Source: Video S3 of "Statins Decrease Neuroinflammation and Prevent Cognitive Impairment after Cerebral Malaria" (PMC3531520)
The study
The authors infect C57BL/6 mice with the malaria parasite Plasmodium berghei ANKA (PbA) and test whether lovastatin changes brain inflammation, small-vessel function and later memory.

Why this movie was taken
It is one of four intravital movies comparing uninfected and PbA-infected mice, each given vehicle or lovastatin. This one is the infected, vehicle-treated animal (label in frame: PBA+VEH). An anaesthetised, ventilated mouse is filmed through an open cranial window over the pial (brain-surface) vessels, on day 6 after infection and about 1 h after dosing according to the methods. Circulating leukocytes are labelled by intravenous rhodamine 6G (red), seen by epifluorescence. Single panel. The paper's matching still images are at 200× total magnification, and the venules it analysed were 30–100 µm wide. No clock or scale bar is visible in the frames supplied; frame interval and duration are not stated. Many frames are repeats (about 236 distinct of 758).

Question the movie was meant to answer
How do labelled leukocytes behave relative to the venule wall and the flowing blood in an infected, vehicle-treated mouse?

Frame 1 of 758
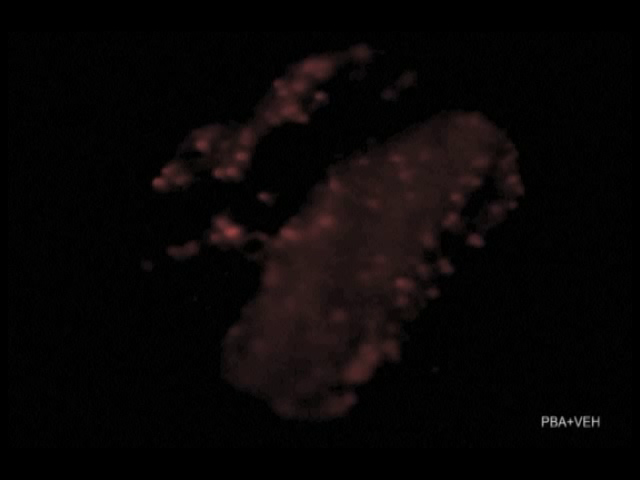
The system is the blood-facing surface of pial venules, where circulating leukocytes meet endothelium in a mouse on day 6 of PbA infection. Rhodamine 6G accumulates in the mitochondria of leukocytes, so they glow as discrete spots while red cells stay dark; it does not distinguish T cells from monocytes or neutrophils. In healthy brain venules, the endothelium displays few adhesion molecules and most leukocytes sweep past. In other PbA-infected mice on day 6, brain ICAM-1 rises nearly tenfold and VCAM-1 and P-selectin about twofold, but E-selectin does not [PMC3118350]. Such molecules slow leukocytes into rolling and then hold them through integrins. The movie tests this by motion: adherent cells should stay put, rolling cells should creep along the wall, and free cells should streak by with the blood.

Already, many leukocytes lie in or beside the vessels. In the wide venule they are concentrated along both margins, especially the side away from the neighbouring narrower vessel, with fewer over the hazy lumen, whose glow probably comes from out-of-focus cells and dye in the blood. The narrower vessel and a short side branch hold crowded, partly merged clusters. This pattern suggests recruitment to an inflamed wall, but a single frame cannot separate firm adhesion from slow rolling, nor show whether blood is flowing, and cells over the lumen may sit on the near wall.

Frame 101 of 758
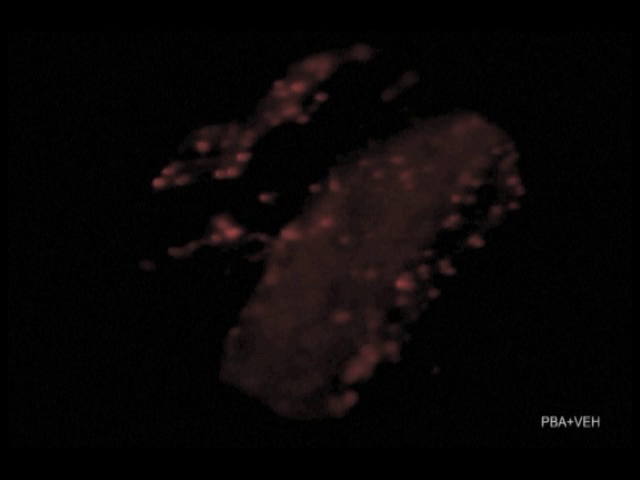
Most leukocytes are holding firm against the wall, but a steady minority creeps along it, and not only over the lumen. Most bright cells on both margins of the wide venule, and most of the clusters in the narrower vessel and side branch, keep the same places relative to one another throughout. Small shifts shared by the whole tissue, with brief defocus, probably come from breathing or pulse. Such persistence is what integrin-held cells would show, probably through LFA-1 and VLA-4 binding ICAM-1 and VCAM-1, though no adhesion molecule is imaged here.

Fainter cells over the lumen drift in small steps along the vessel, toward the side-branch junction and beyond. A faint cell on the margin nearest the narrower vessel does the same, ending just upstream of that junction, and small cells on the lumen-facing edge of the crowded far margin also slip downstream between held neighbours. In the narrower vessel an early mover travels the opposite way along its own axis. A shared direction within the wide venule, and a different one next door, suggests that each vessel's own blood flow drags these cells on weak bonds, probably selectin-mediated; crawling is possible. Fast free cells cannot be followed at this sampling.

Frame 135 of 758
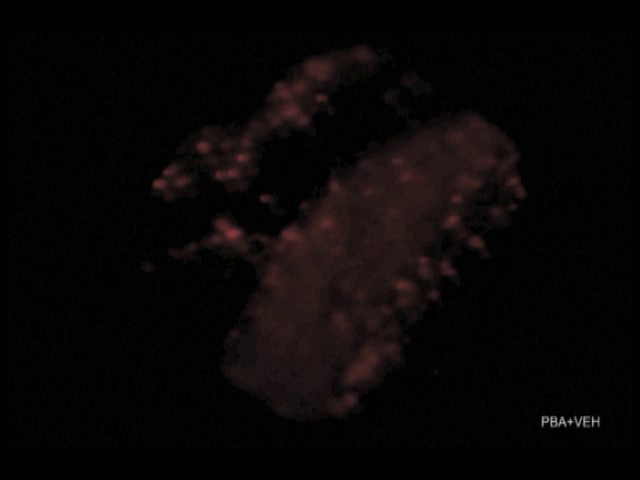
Rolling and firm adhesion are now visible side by side on the same stretch of endothelium. A leukocyte at the wide venule's margin facing the narrower vessel slips about two cell widths toward the side-branch junction, while the bright cell just behind it, the pair ahead of it and the isolated cell between the vessels all stay in place. Tissue motion therefore cannot explain its travel, which strengthens the earlier tentative reading. A slow path hugging the wall suggests that blood flow drags the cell while selectin bonds break and re-form, though crawling would look similar at this sampling.

A faint cell over the lumen takes the same direction but covers less ground. This difference probably reflects how strongly each cell is tethered, or the local shear; repeated frames prevent a true speed. The crowds on the opposite margin and in the narrower vessel largely hold. No cell can be seen clearly arresting or detaching, and the softer, haloed cells at the end are defocused, not spreading.

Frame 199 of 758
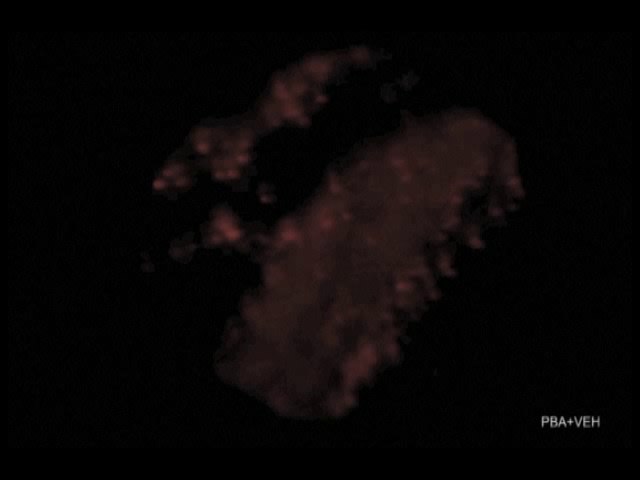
Leukocytes keep rolling past neighbours that stay firmly held, so the inflamed wall is supporting both behaviours at once. A faint cell over the wide venule's lumen moves about three cell widths diagonally toward the held pair near the side-branch junction and is closing on it by the end. The cell on the nearby margin creeps the same way, until it can no longer be separated from the bright stationary cell at the junction. It may have stopped there, passed beneath it or left, so this is not evidence of arrest.

The margin cell remains the faster of the two: it covers a similar distance in roughly two-thirds of the frames before it merges. Cells on the same wall therefore travel at different rates, probably because their bonds to the endothelium or the local shear differ, though repeated frames could exaggerate uneven steps.

The held pair near the junction, the isolated cell between the vessels and most of the narrower vessel's crowd keep their places, consistent with lasting adhesion. The final dimming is defocus, not detachment.

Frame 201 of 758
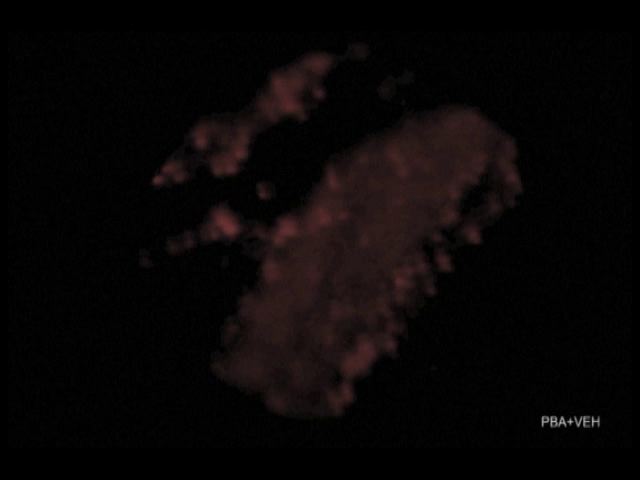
The leukocytes held on the endothelium stay held, and no cell can be seen arresting, detaching or rolling a measurable distance over this very short interval. The narrower vessel's clusters, the isolated cell between the vessels, the side-branch group and the cells on both margins of the wide venule all shift slightly together and keep their spacing. That is the brain surface moving, probably with breathing or pulse, rather than cells travelling on the wall.

A faint bulge shows again beside the bright cell at the side-branch junction. A dim cell has occupied that spot since the start, so the bulge is at least partly this held neighbour. It does not settle whether the margin cell lost there earlier has stopped or is passing over it.

The lack of visible rolling does not mean that rolling has ceased. Slow rollers would barely advance in this time, so the interval mainly confirms that adhesion keeps cells in place while the vessel itself moves.

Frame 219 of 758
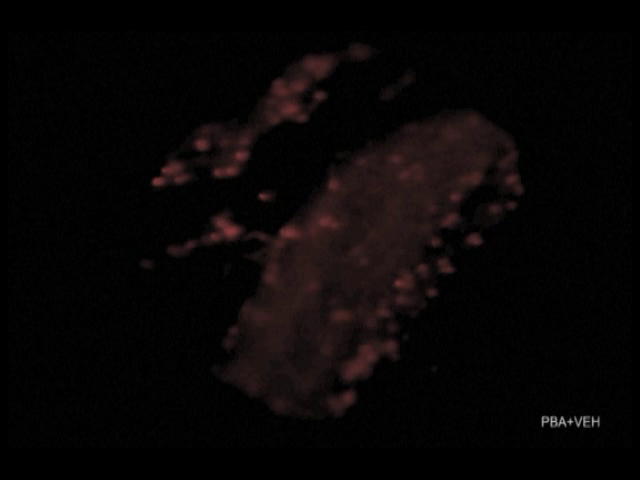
The inflamed endothelium is still holding most of its leukocytes, and what had looked like merged clusters now separates into individual adherent cells. The crowds in the narrower vessel and along the wide venule's far margin become rows of distinct bright spots at the same sites. Because this happens abruptly across the whole field, it is refocusing, not recruitment, and the isolated cell's change from a halo to a compact, elongated spot is not a change in cell shape. Side-by-side packing fits a wall with many adhesion sites, probably integrin-supported.

The bulge at the side-branch junction resolves into a spot just beyond the bright held cell, which is clearly brighter than the neighbour that had always sat there and then falls back to its usual level. The extra light is probably the earlier margin roller slipping over that neighbour and moving on, although the two cells are never seen apart.

Over the lumen, the faint leukocyte that had been closing on the held pair reaches the brighter of the two and touches its lumen-facing side. Contact is only just made, so this shows a roller meeting a held cell, not arrest.

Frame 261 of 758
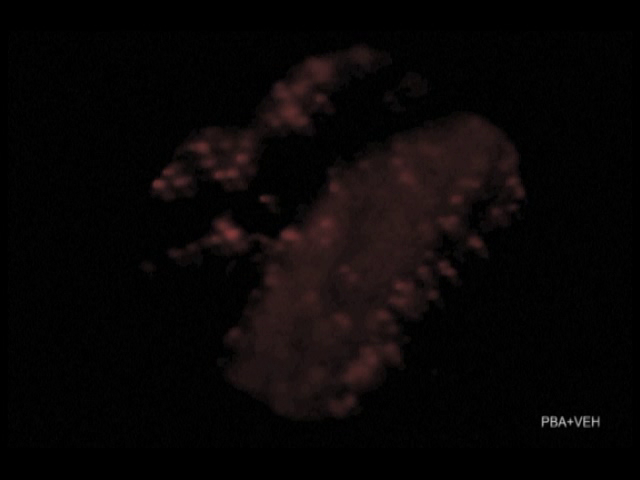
Slow transport along the wide venule's wall is visible again while firmly held leukocytes keep their places. The faint leukocyte that had touched the bright partner near the side-branch junction slides round its lumen-facing side and shows as a separate spot just downstream, about two cell widths in all, while the partner does not move. Contact with a held cell therefore did not stop it. Two faint cells over mid-lumen also travel together by about two cell widths in the same direction, as the bright junction cell, the isolated cell and the upper-lumen cells show only the shared tissue shift. Paired movement suggests similar tethering and shear, probably selectin-mediated rolling on the near wall, though crawling remains possible.

In the narrower vessel, one cell creeps up to a held round leukocyte and another crosses a formerly dark gap between clusters. The held neighbours were already distinct, so focus alone explains this poorly. Both head toward the vessel's other large cluster, opposite to the wide venule's rollers, as expected if the two vessels carry blood in opposite directions. Neither has been seen to arrest. The final blurring is defocus, not spreading or detachment.

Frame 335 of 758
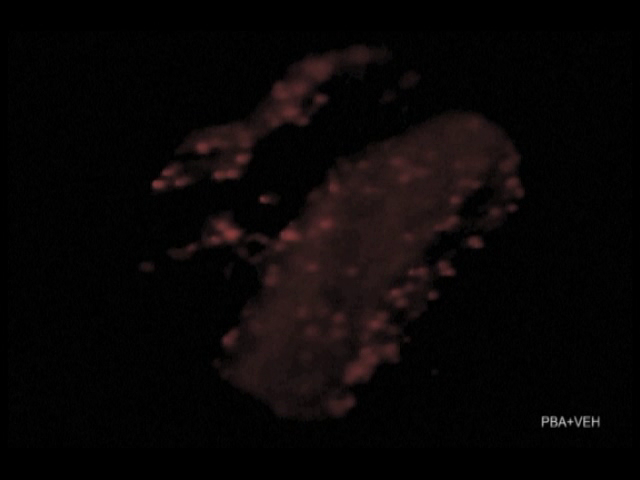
Rolling along the near wall is now clear. The leukocyte that slid past the held partner by the side-branch junction separates steadily from it, covering about three cell widths downstream. The partner, the bright junction cell and the isolated cell between the vessels stay fixed, so the travel is the cell's own.

A second faint cell, nearer mid-lumen, becomes traceable partway through and travels the same way at about one and a half times that pace. Blood carrying a free cell would sweep it away, so both are probably still tethered, with weaker bonds or higher shear on the faster one. On the lumen-facing edge of the far margin a small leukocyte also creeps downstream toward its held neighbours. Selectin bonds are the likely tethers, though crawling with the flow is not excluded.

The earlier mid-lumen pair cannot be followed to the faint group now farther downstream. In the narrower vessel, the cell that had come up to the round leukocyte slips past it and continues the same way, leaving the round cell alone; that vessel and the far margin otherwise largely keep their adherent cells. Some darker gaps there are sharper focus, but the one between the narrower vessel's clusters also opens because its rolling cell has moved on.

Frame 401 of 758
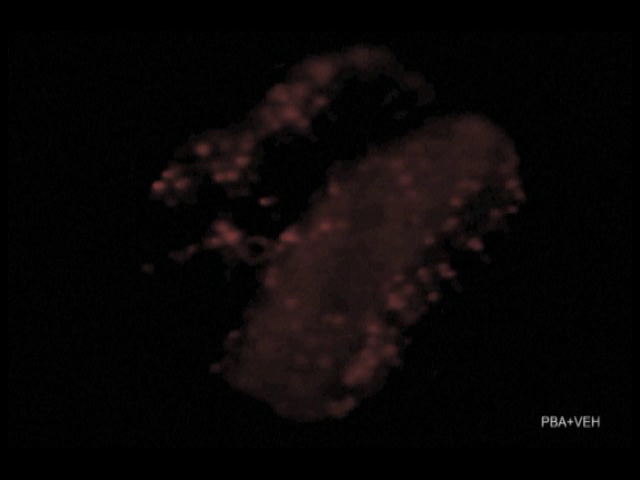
The wide venule's wall keeps passing slow leukocytes downstream while holding others, and the passing cells do not keep a steady pace. The cell that had slid past the partner by the side-branch junction travels nearly four more cell widths, mostly early in the interval, then slows without clearly stopping. The mid-lumen roller does the same, and the small leukocyte on the far margin's edge also hurries briefly and then slows. A change shared by three separate cells, around one blurred view, points to a short rise in flow or to uneven recording rather than to each cell's own tethers.

In the faint group farther downstream, one leukocyte stays fixed while a neighbour drifts on, so some cells over the lumen are also held, probably on the near wall. At the end two spots lie at the held cell's site; the mid-lumen roller may have reached it, but the jump is too large to be sure.

Upstream, a new faint cell creeps toward the fixed partner and ends beside it. Contact is recent, so arrest is not shown. In the narrower vessel another leukocyte crosses the stretch between the two large clusters, again opposite to the wide venule's direction.

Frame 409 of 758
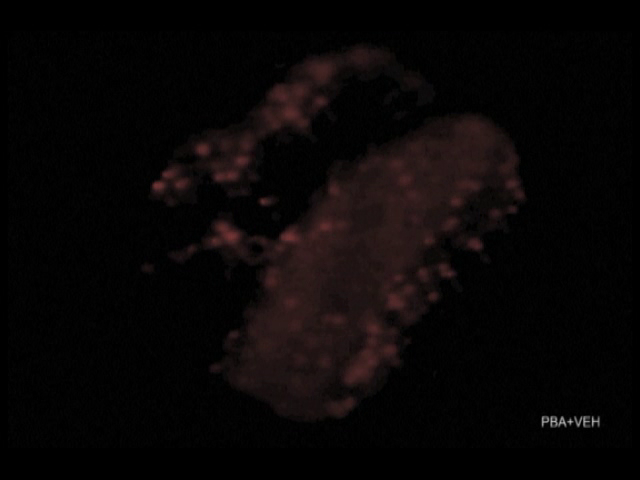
No leukocyte can be said to roll, arrest or detach here, because the interval holds a single view of the venule shown again rather than a new moment. Cells on both margins of the wide venule, the isolated cell and the narrower vessel's clusters keep exactly their spacing, which adds nothing to the case for adhesion.

The faint cell that had crept up to the fixed partner near the side-branch junction is still beside it, and the two spots at the held site farther downstream also remain together. Neither can be counted as a pause, since no biological time is seen to pass. Slight changes of sharpness, including very faint spots over the lumen, come from the repeated image being redrawn and are not newly tethered cells.

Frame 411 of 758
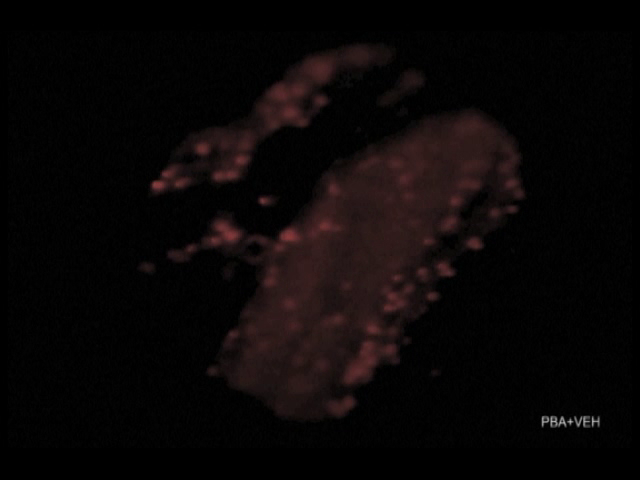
The endothelium keeps its leukocytes in place over this very short interval, and no cell that can be matched between the two frames clearly rolls. Crowded cells along the wide venule's far margin separate into distinct individuals at the same sites. The narrower vessel sharpens too, so this is refocusing rather than recruitment or cells spreading apart. The whole scene also brightens, lumen and held cells alike, which is a change in illumination or camera gain and not extra dye in the cells. The small cell just beyond the bright one at the side-branch junction also becomes clearer without moving, and the recent arrival remains beside its fixed partner. Both could be integrin-held or rolling too slowly to register.

A faint spot is now visible over mid-lumen, where none could be made out before. It may be a leukocyte newly tethered to the near wall, one passing with the blood, or one already there that the sharper, brighter view reveals. With no approach seen, capture cannot be claimed.

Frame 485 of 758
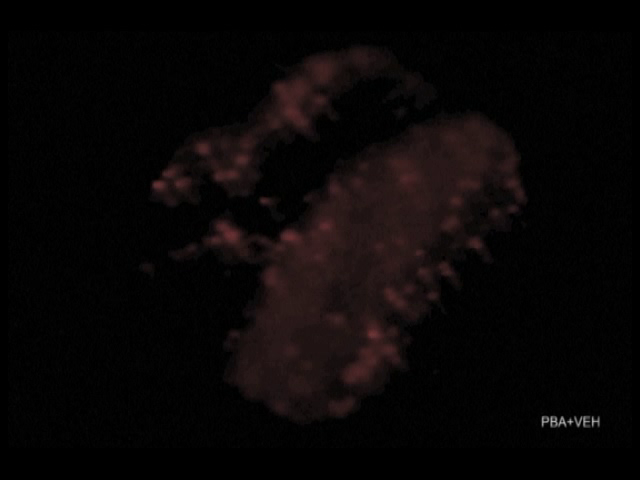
The recent arrival beside the fixed partner near the side-branch junction was never arrested. It slows while it rounds that partner, separates on the downstream side and travels about four cell widths in all. Selectin bonds probably let it go on rolling while its neighbour, probably integrin-held, stays put, though crawling is possible.

The faint mid-lumen spot is not a free cell passing with the blood. It advances in small steps by nearly two cell widths toward the fixed cell farther downstream, then is lost, so it is probably tethered to the near wall; how it arrived remains unseen. A roller nearer the junction margin also creeps on before fading.

The far margin is passing cells too: a bright leukocyte at the downstream end of its held cluster leaves that cluster and rolls about three cell widths to the next group, where it becomes inseparable from a held cell. It may have stopped there, but the overlap hides the outcome.

The small cell just beyond the bright junction cell keeps its place and roughly doubles in brightness for a while before returning to normal, probably as another roller slides over it. Most other cells of the far margin and narrower vessel stay put; the final smearing is not spreading or detachment.

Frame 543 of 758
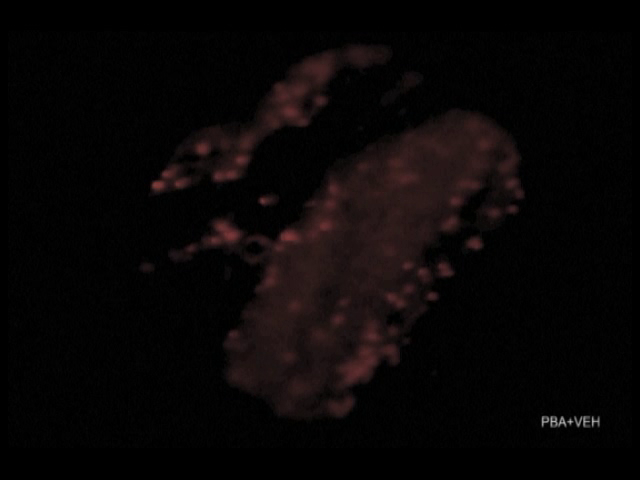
The far margin goes on passing single leukocytes between its held ones. A small leukocyte on its lumen-facing edge creeps steadily downstream by nearly two cell widths, while its larger neighbours stay fixed, so both margins support slow transport as well as adhesion.

Over mid-lumen, a faint companion separates from the fixed cell farther downstream and is then lost, another contact that did not become arrest. Behind it, the leukocyte that had passed the partner near the junction and a mid-lumen roller first creep along. After a blurred view, two spots appear about four cell widths farther downstream, displaced by similar amounts, and then barely advance. A lapse in the recording is a poor explanation, because the far-margin roller and a roller farther upstream move only their usual small step between the same views. If these are the same cells, both may have let go and been carried by the blood before being caught again; they could also be two different cells, and their identity is not certain.

The narrower vessel's clusters and the junction cell keep their sites, consistent with continued, probably integrin-mediated, adhesion.

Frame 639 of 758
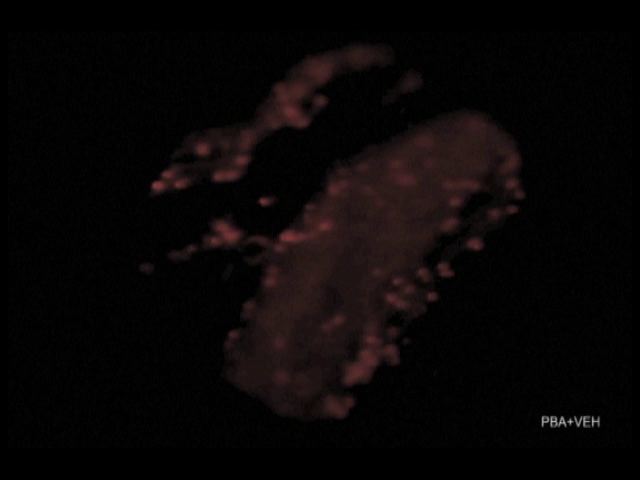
The venule wall is sorting slow leukocytes by strength of attachment, and contact with a held cell still does not make a passing one arrest. Over mid-lumen, a faint leukocyte creeps up behind the fixed cell, merges with its outline and emerges on the downstream side, about three cell widths in all, while the fixed cell stays put. At the margin near the side-branch junction, another does much the same, coming down from upstream, merging with a held neighbour and then extending toward the bright junction cell. Weak selectin bonds probably carry the passers and integrins hold the others, though crawling is possible.

A second lumen cell, nearer the junction side, travels about four cell widths, fastest at the end. The small far-margin roller instead covers about two, then nearly stops among held neighbours. Opposite changes of pace at the same time argue against blood flow alone setting speed; local tethering probably contributes. Whether the far-margin cell has arrested is not yet clear.

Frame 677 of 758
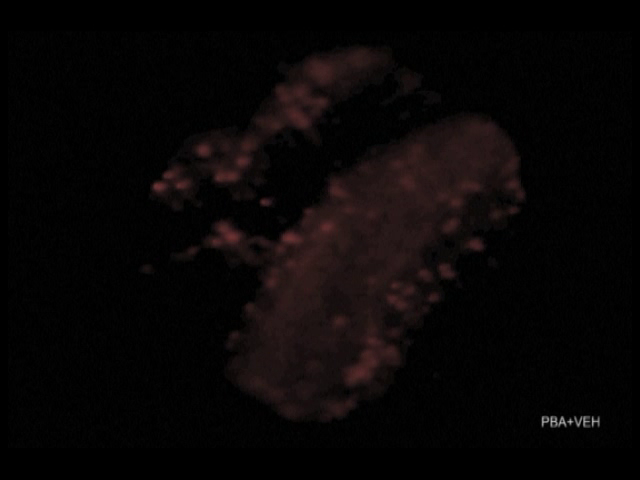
The wall keeps letting weakly attached leukocytes slip past firmly held ones, and this interval gives two of the cleaner examples. A faint cell over the upstream lumen creeps about three cell widths diagonally toward the side-branch junction, remaining traceable as the isolated cell and bright margin cells stay put. This gradual travel favours continuous tethering, probably selectin-mediated rolling, over free flow, although crawling remains possible.

By the junction, the passing cell that bridged a held leukocyte and the bright junction cell clears the gap early, leaving both in place. It can be followed step by step along the lumen side of the junction cell and ends just downstream, nearly four cell widths on, so meeting two held cells did not stop it. Farther downstream, the fixed lumen cell loses its companion, which probably moved on.

The small far-margin roller moves less than half a cell width and sits among held neighbours, a stall that could become arrest. In the narrower vessel one leukocyte rolls between the clusters, against the wide venule's direction, while the rest of its crowd and the far-margin clusters largely stay, consistent with lasting integrin adhesion. The final haze around them is softer imaging, not leakage or detachment.

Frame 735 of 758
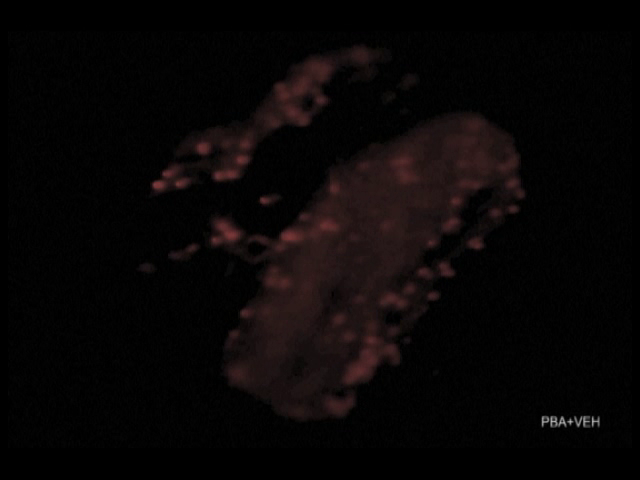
Leukocytes are still rolling into contact with held neighbours, and the inflamed wall keeps both kinds of cell. A faint leukocyte just upstream of the fixed partner near the side-branch junction creeps about one and a half cell widths toward it, then blends with its lumen-facing edge. The partner, the bright junction cell and the isolated cell between the vessels do not travel. Because an earlier arrival here slid on past, this new contact is not evidence of arrest. The cell that had passed the junction keeps going, about two cell widths, and comes to lie against a held cell just downstream.

Farther downstream, a faint cell appears beside the fixed lumen cell and passes on its far-margin side to lie downstream of it. Weak selectin bonds would allow such travel while integrins hold the neighbours, though crawling is not excluded.

The small far-margin roller, nearly motionless before, moves on by about one cell width and then merges with the next held neighbour, so its stall was not firm arrest. The rest of the far margin and the narrower vessel keep most of their cells; the dark gaps opening there mostly reflect sharper focus, not detachment.

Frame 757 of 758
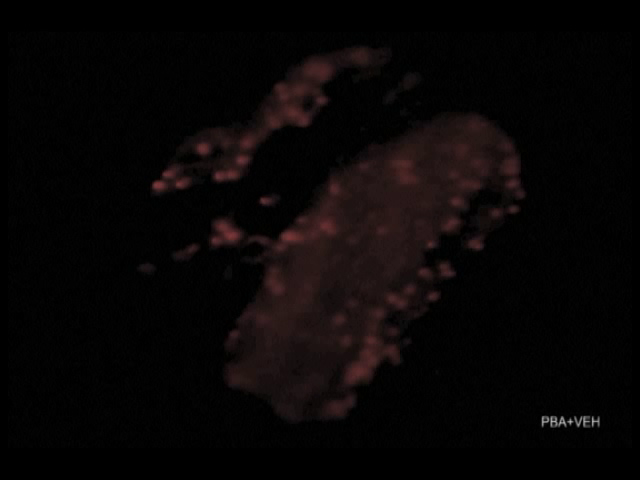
The venule wall ends the movie as it was at the start, holding many leukocytes firmly while letting a minority creep. Over the lumen, a faint mid-vessel cell, the spot just downstream of the fixed cell and a faint cell upstream of that fixed cell each advance by about one cell width in the usual direction, while the fixed cell stays put. On the far margin, the small roller that had stalled and merged with a held neighbour appears to emerge on its downstream side. Below the junction, the passing cell edges round the held one it had met. These moves fit slow, probably selectin-mediated rolling, though crawling remains possible. The recent arrival cannot be separated from the partner near the side-branch junction, so its arrest is unproven.

A bright cell on that same margin, well downstream of the junction, fades without visibly travelling. The nearby vessel edge dims too, so focus is as likely as detachment. The narrower vessel and far margin largely keep their cells.

Across the movie, lasting adhesion dominates, with a steady traffic of slow movers among it. That pattern fits an inflamed endothelium, but linking it to infection needs the uninfected animal.

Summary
Inflamed endothelium can capture leukocytes from the blood, let them roll on short-lived bonds and hold some through integrins binding ICAM-1 and VCAM-1. In other PbA-infected mice on day 6, brain ICAM-1, VCAM-1 and P-selectin rise but E-selectin does not [PMC3118350]. The movie shows the cells' motion but not the molecules. With no clock, times are frame numbers.

At frame 1, leukocytes already crowd the wide venule's margins, the narrower vessel and the side branch. About fifty labelled spots keep their sites for more than 600 frames, while the tissue shifts slightly and drifts in and out of focus. Among them runs steady slow traffic from start to finish: at any time roughly one traceable spot in five is moving, typically about three cell widths per 100 frames. The wide venule's clear movers all go one way, past the side-branch junction, over the lumen and along both margins. The few in the narrower vessel go the opposite way. One cell reaches, touches and passes a held partner (135–335), another slows beside it and moves on (377–485), and a far-margin cell creeps, stalls among held cells (599–679), then moves again. No complete sequence of capture, rolling and lasting arrest is visible.

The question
The movie answers partly. In this infected, vehicle-treated mouse, most distinct leukocytes stay fixed to the wall, while a sizeable minority moves slowly downstream past them. Uniform direction within the wide venule, with the reverse in its neighbour, favours rolling driven by each vessel's flow. Crawling is not excluded: in other mice with cerebral malaria, leukocytes roll, crawl or attach firmly, and CD8+ T cells crawl at about 3 µm per minute [PMC4256476]. A time stamp would separate the two. Rolling speed, adhesion duration in seconds and behaviour relative to free blood remain unknown, because repeated frames distort pace and fast cells cannot be followed. The companion uninfected, vehicle-treated movie shows far fewer distinct cells, but its lumen is much hazier, and the infected, lovastatin-treated one also shows lasting adherent cells. One movie per group cannot attribute adhesion to infection or judge lovastatin.

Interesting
1. Passing leukocytes touch held cells without stopping, at the partner (199–261, 411–485), the mid-lumen fixed cell (543–639) and the junction (639–677). Holding may depend on each cell's activation or subset more than on its location. Contact and departure are fairly certain; the explanation is tentative. Subset-specific labels with LFA-1 or VLA-4 blockade would test it.

2. Some changes of pace are private and others shared. From 543 to 639 one lumen cell speeds up while the far-margin cell nearly stops, which suggests local tethering or shear. Early in 335–401 three rollers hurry together, which suggests flow or uneven recording. My confidence is moderate, because timing is imperfect. Timestamped high-speed imaging with flow-tracer beads and blockade of P-selectin or VLA-4 could separate these causes.

3. An isolated leukocyte between the vessels stays in place throughout, and some far-margin cells lie beyond a dark gap beside the lumen. They could be in small, poorly filled branches, or already in the perivascular space. The positions are clear, but which side of the wall they occupy is unknown, and no crossing is seen. Two-photon imaging with plasma dextran and labelled endothelium, followed by basement-membrane staining, would tell.

